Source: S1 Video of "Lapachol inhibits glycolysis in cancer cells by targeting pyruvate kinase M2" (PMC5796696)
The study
The authors test how lapachol, a plant naphthoquinone, affects energy metabolism, proliferation and survival of cultured human melanoma cells, alone or together with the mitochondrial protonophore DNP (2,4-dinitrophenol).

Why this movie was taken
It is the control of a four-movie set (control, lapachol, DNP, lapachol + DNP). MEL103 cells (NRAS mutant) on a glass-bottomed plate were treated overnight (about 12 h) before imaging; the control is taken to be the DMSO vehicle, though the caption says only "Control". Cells were then incubated with 5 nM TMRM (red), a dye whose fluorescence reports mitochondrial membrane potential. Single panel, live spinning-disk confocal, 37°C, 5% CO2. The printed clock runs from 00:00:00 to 03:58:00 over 120 frames, read as h:min:s, about 2 min per frame; the methods instead state every 3 min for 3 h. No scale is given.

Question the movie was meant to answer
In control cells, what does the TMRM signal look like, and does it change over the hours of imaging?

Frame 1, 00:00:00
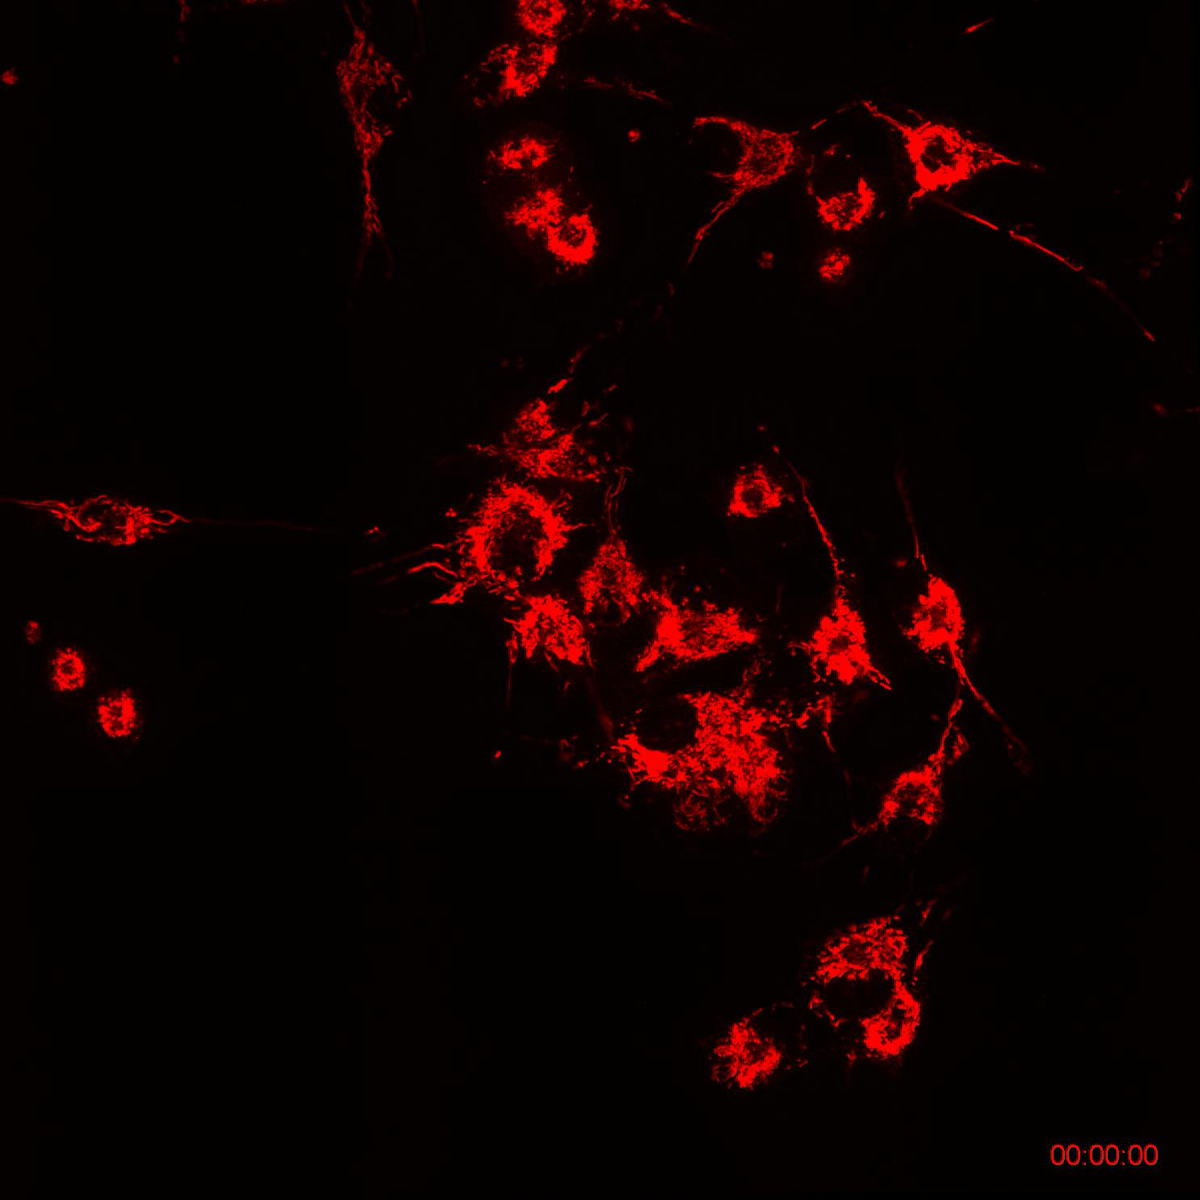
These melanoma cells are holding a voltage across their inner mitochondrial membranes. Electron transport normally pumps protons out of the matrix, and ATP synthase uses their return to make ATP. TMRM is a permeant cation that gathers in the negatively charged matrix, and at 5 nM its brightness should rise and fall with that voltage. DNP carries protons back across the membrane and so dissipates the voltage; the set asks what lapachol does, alone or with DNP. This control, presumably vehicle-treated overnight, shows whether the voltage lasts without either drug.

At the start, essentially every cell seen retains TMRM in discrete mitochondria, while nuclei stay dark and cytoplasm nearly so, as expected if the dye is held by membrane potential. Mitochondria crowd around the nuclei, and threadlike ones line the long, thin processes of spindle-shaped and branched cells, probably along microtubules. Many are elongated rather than uniformly swollen or fragmented, which fits a healthy population. A few small, round cells also hold dye; they could be poorly attached, dividing or stressed. Brightness differs among cells, but mitochondrial density and focal depth contribute, and the densest perinuclear clusters look saturated, so further increases there could be hidden.

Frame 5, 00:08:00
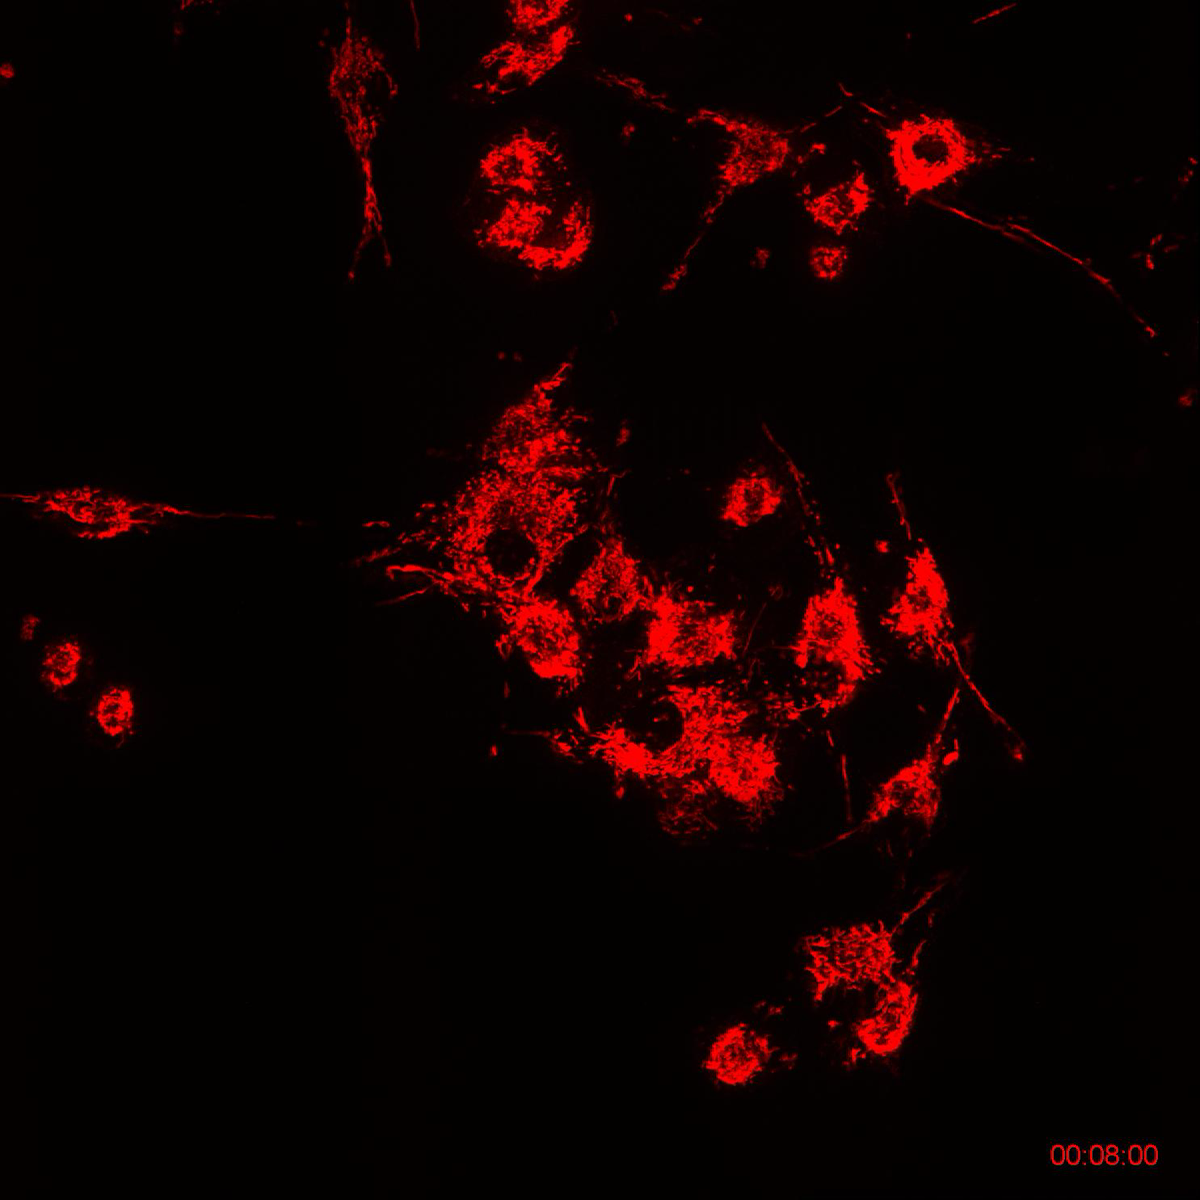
The melanoma cells keep their mitochondria energised over these eight minutes: every cell body followed still holds TMRM in discrete organelles, with nuclei dark and no spread of dye into the cytoplasm, so neither gradual nor sudden depolarisation is evident.

What changes is where mitochondria appear. In the large cell of the central cluster, a clear perinuclear ring gives way, mostly between 4 and 6 min, to a broad field of short mitochondria that meets its upper neighbour's. Mitochondria may be spreading outward, but several other cells fill in at about the same time, so a small focal shift probably contributes, and the added signal should not be read as rising voltage.

In the thin processes, mitochondria look mobile. Threads in the process reaching toward the central cluster bend, branch at its far end and then gather into a short clump, consistent with transport along microtubules. A neighbouring process shows a more broken row, from either fission or separation of moving organelles.

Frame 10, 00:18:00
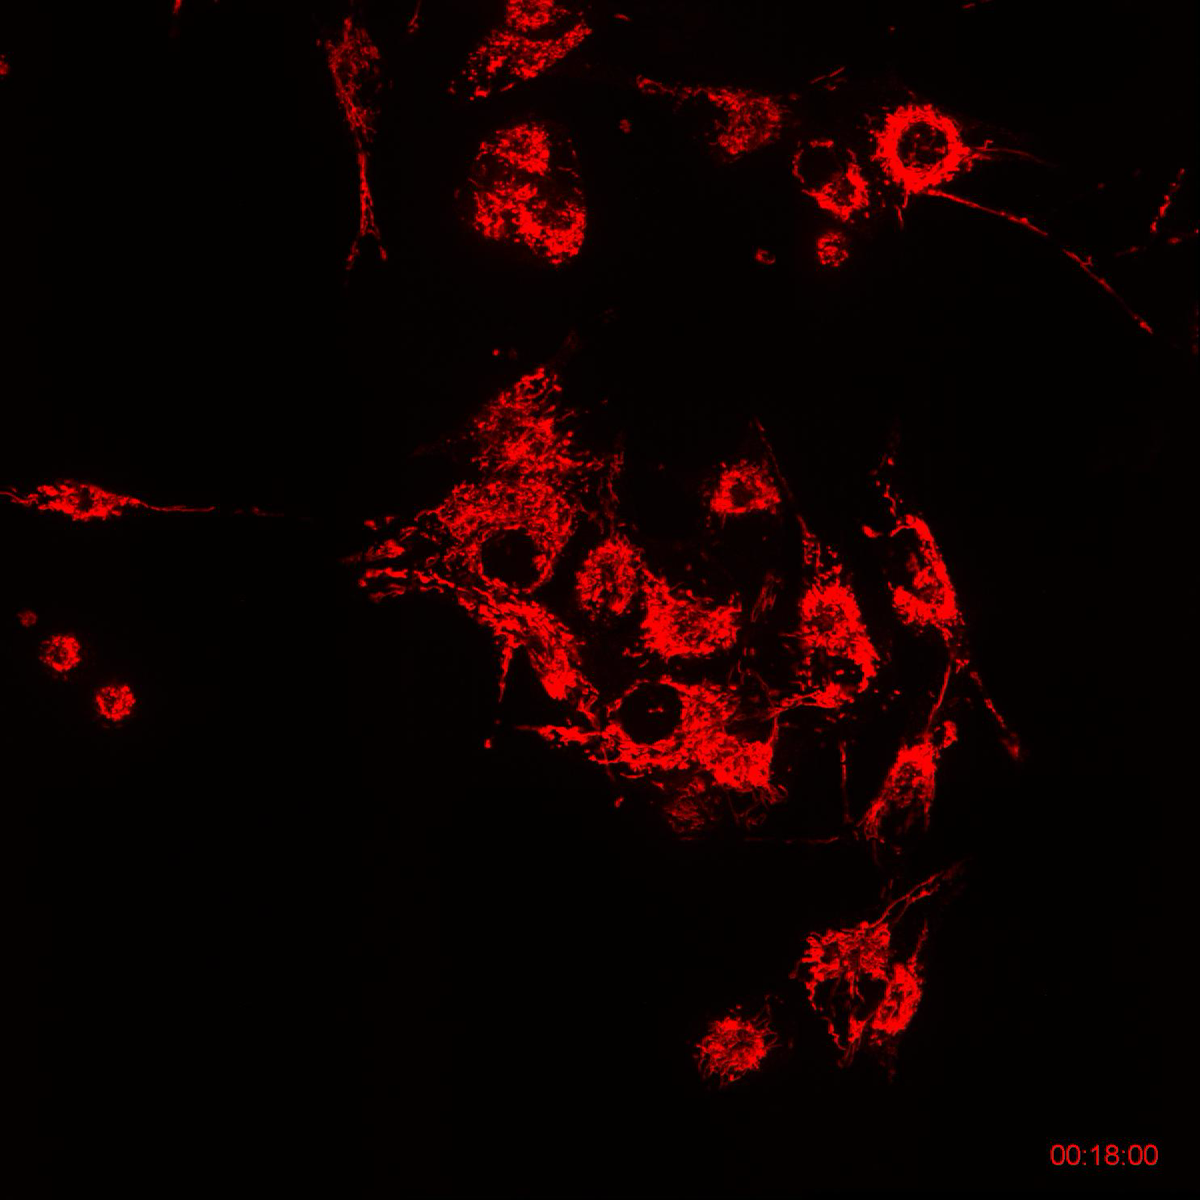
The melanoma cells remain energised while reshaping themselves and redistributing mitochondria. TMRM stays in discrete organelles in every cell body followed, with no cell-wide dimming or spread into the cytoplasm, so there is still no sign of depolarisation.

The clearest directional event is in the branched cell near the bright ring-shaped one. Mitochondria at the end of its lower process move steadily back toward the cell body between 8 and 14 min, and the process is empty of signal by 16 min. They stay bright as they withdraw, which favours a retracting process or transport toward the nucleus over loss of voltage in place; without a membrane marker, the two cannot be separated.

Below the large central cell, a compact neighbour elongates and its mitochondria align into strands, probably as it spreads along its cytoskeleton. Dark nuclei become more sharply outlined in several cells together, so focal drift probably contributes. One small cell's mitochondria now border a round dark space, either its nucleus or a vacuole.

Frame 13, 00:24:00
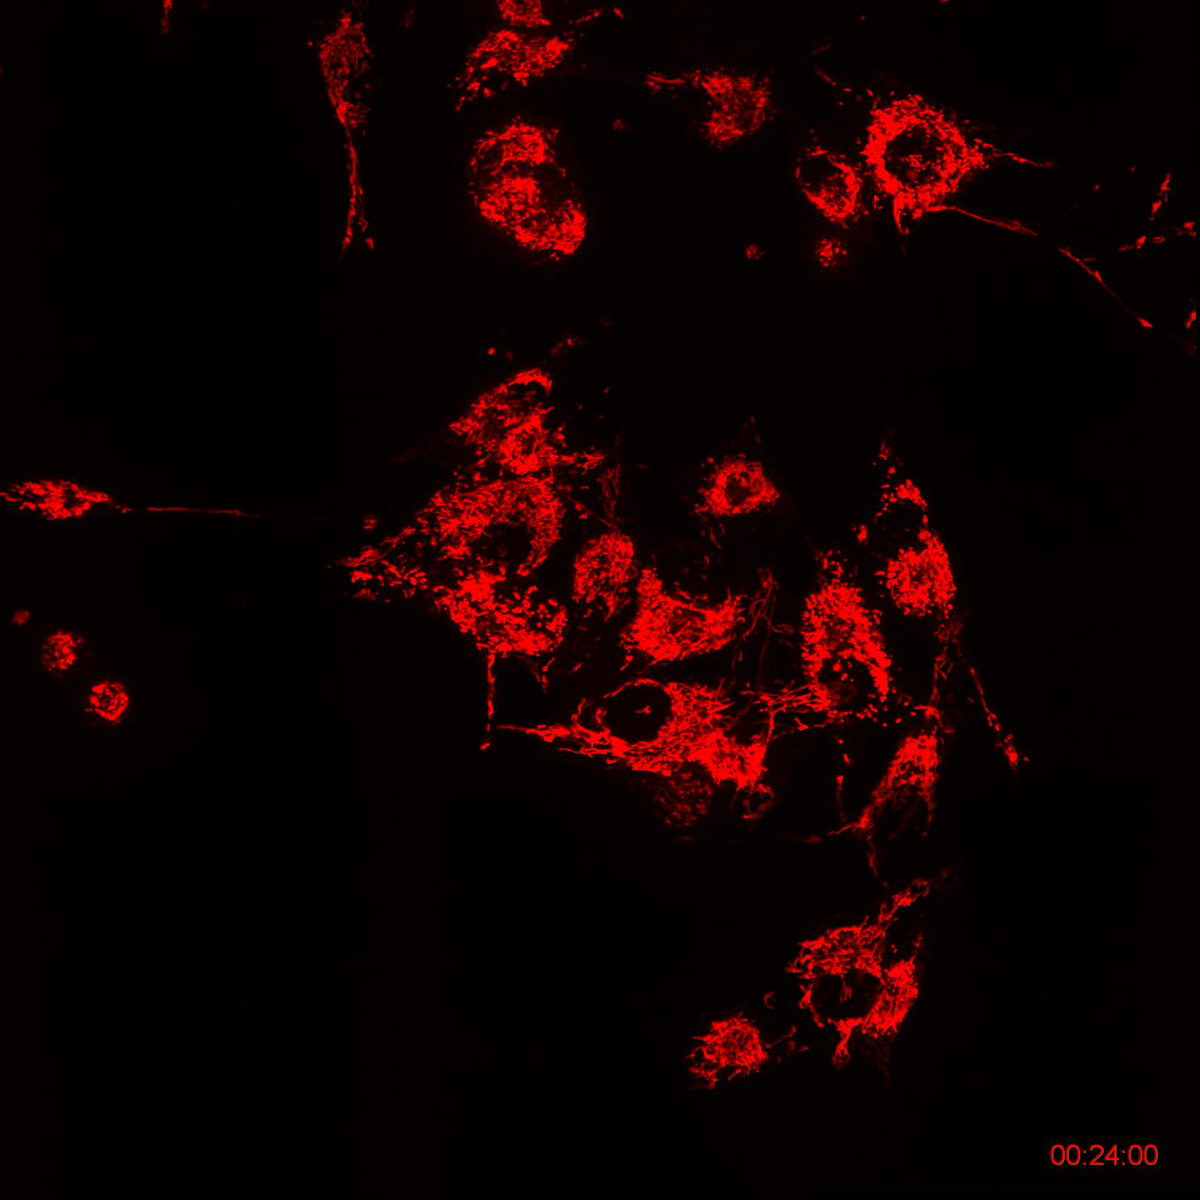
The melanoma cells keep their mitochondrial voltage while changing shape within minutes. TMRM stays in discrete organelles with no lasting dimming in any cell body followed, so reshaping here comes without detectable depolarisation.

The neighbour below the large central cell reverses its elongation. Between 18 and 20 min its lower end pulls back from the cell beneath, and by 24 min its aligned strands have become a compact field of short mitochondria. The earlier stretch was therefore transient rather than steady spreading. Probably an adhesion released and actomyosin drew the end in; the shorter profiles could mean fission, or strands that crumple or tilt as tension falls.

The ring-shaped cell does the opposite: its tight perinuclear ring loosens, mainly after 22 min, and separate mitochondria reach a broader, angular outline, suggesting flattening. In the spindle cell at the right edge of the cluster, mitochondria in the body gather into a rounder mass, leaving a separate group in its upper process.

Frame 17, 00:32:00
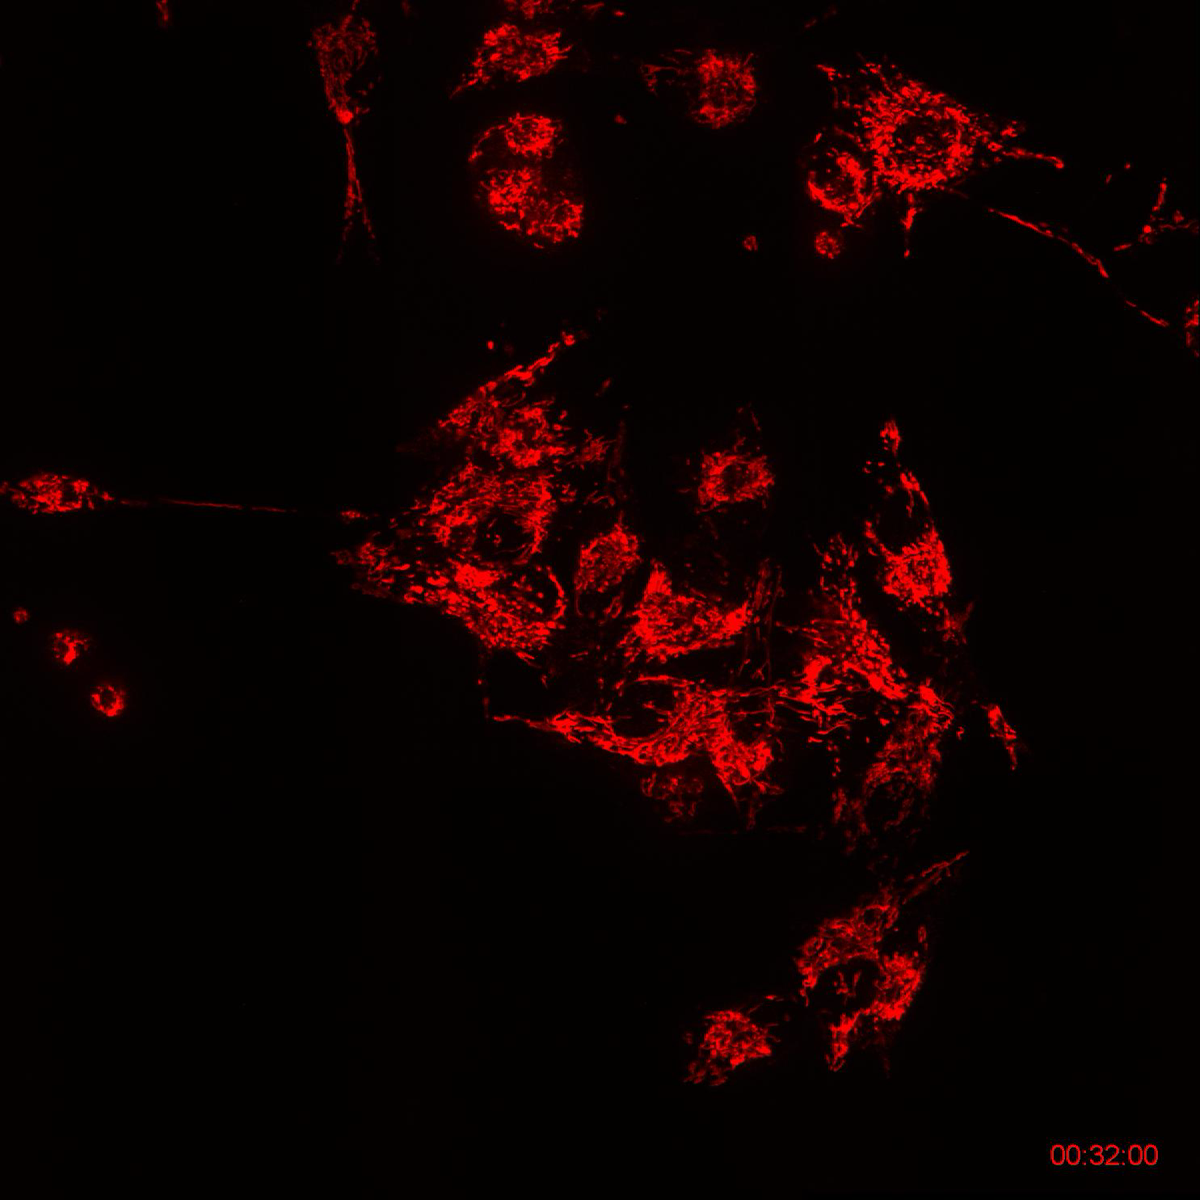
The melanoma cells go on spreading and realigning their mitochondria while keeping them energised. TMRM remains in discrete organelles, with no cell losing it or leaking it into the cytoplasm. Some dense clusters and small round cells look fainter by 32 min, but unevenly; thinning and focus could explain this, so it is not evidence of falling voltage.

Reshaping is greatest at the right of the cluster. The oval cell beside the spindle cell takes a wedge shape by 28 min, then its mitochondria fan out as strands toward its neighbours. The narrow cell below broadens progressively into a looser network, probably flattening as its cytoskeleton and adhesions reorganise. Longer strands argue against stress-induced fragmentation here.

The ring-shaped cell keeps loosening its perinuclear ring, supporting flattening. The isolated cell's long process still carries a faint, broken line of mitochondria most of the way to the cluster, about as far as in the first minutes, so it is an established process rather than a new extension. The short process below the central cells loses most of its signal by 32 min, through withdrawal, loss of voltage or leaving focus.

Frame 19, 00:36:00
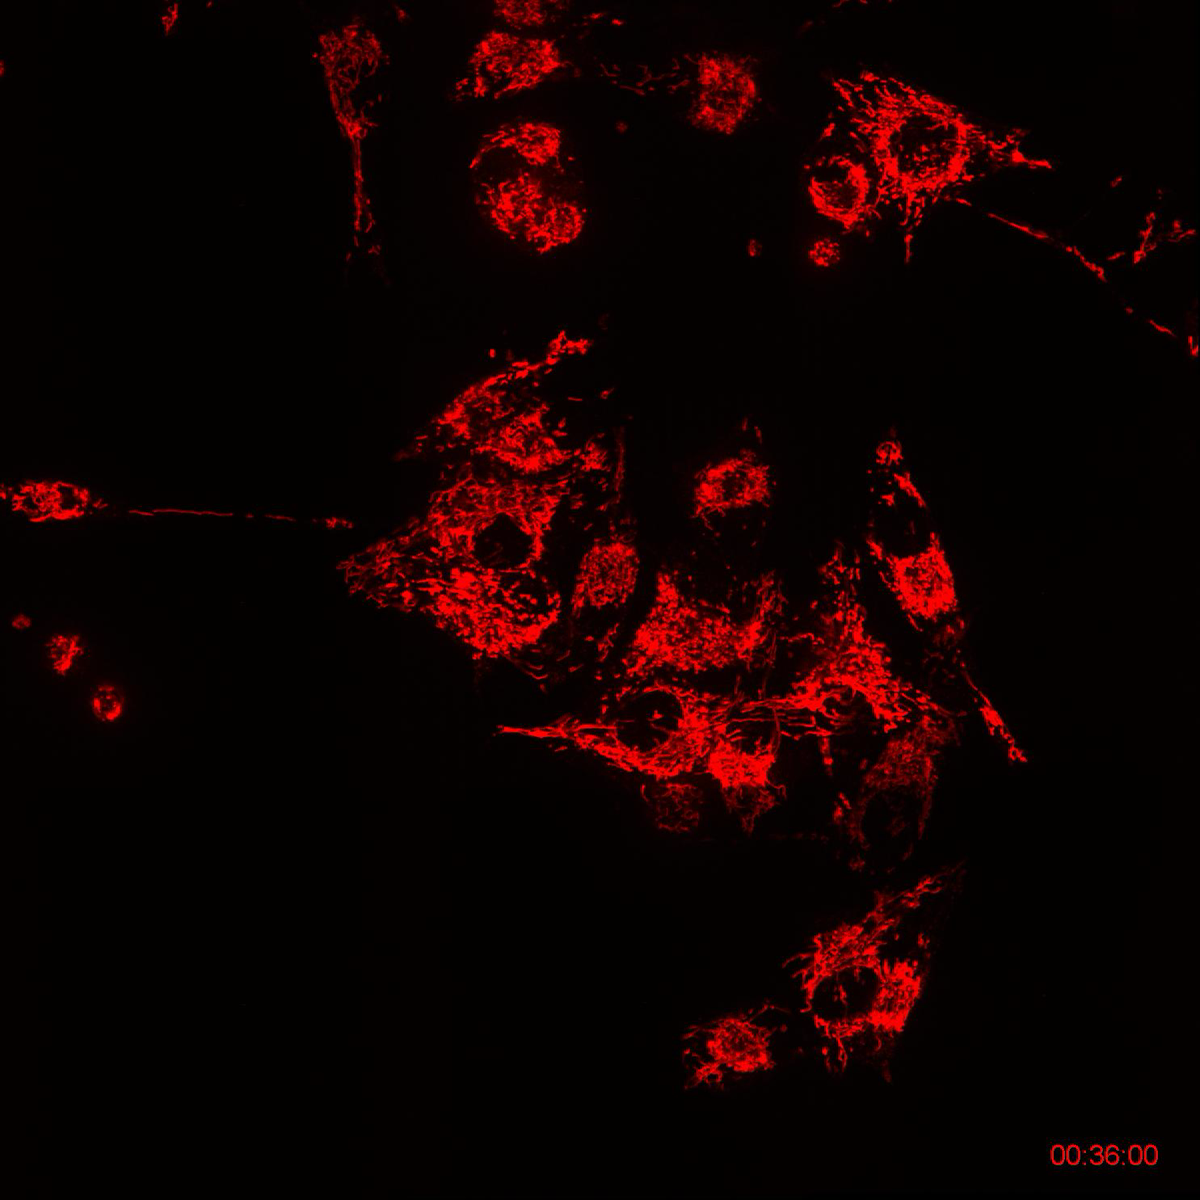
The melanoma cells stay energised. TMRM remains in discrete mitochondria, and many clusters that looked fainter at 32 min are bright again, so that dip was probably focus or thinning rather than falling voltage. The exception is the cell at the lower right of the cluster, the narrow one that has been broadening. Its organelles have lost about a quarter of their brightness since 28 min, while the signal summed over the cell is almost unchanged. Spreading the same dyed mitochondria through a flatter cell would explain that, without a drop in voltage.

The triangular cell in the middle of the cluster broadens steadily, and its mitochondria extend into the gap beside its right-hand neighbour, probably following a spreading edge. Below the spindle cell, a short clump becomes a thin file of mitochondria, consistent with transport along a process or with more of it entering focus.

Several nuclei become sharply outlined together, which suggests a shared focal shift. The ring-shaped cell does not tighten again: its mitochondria keep fanning out as strands into an angular outline with short processes, so its flattening continues.

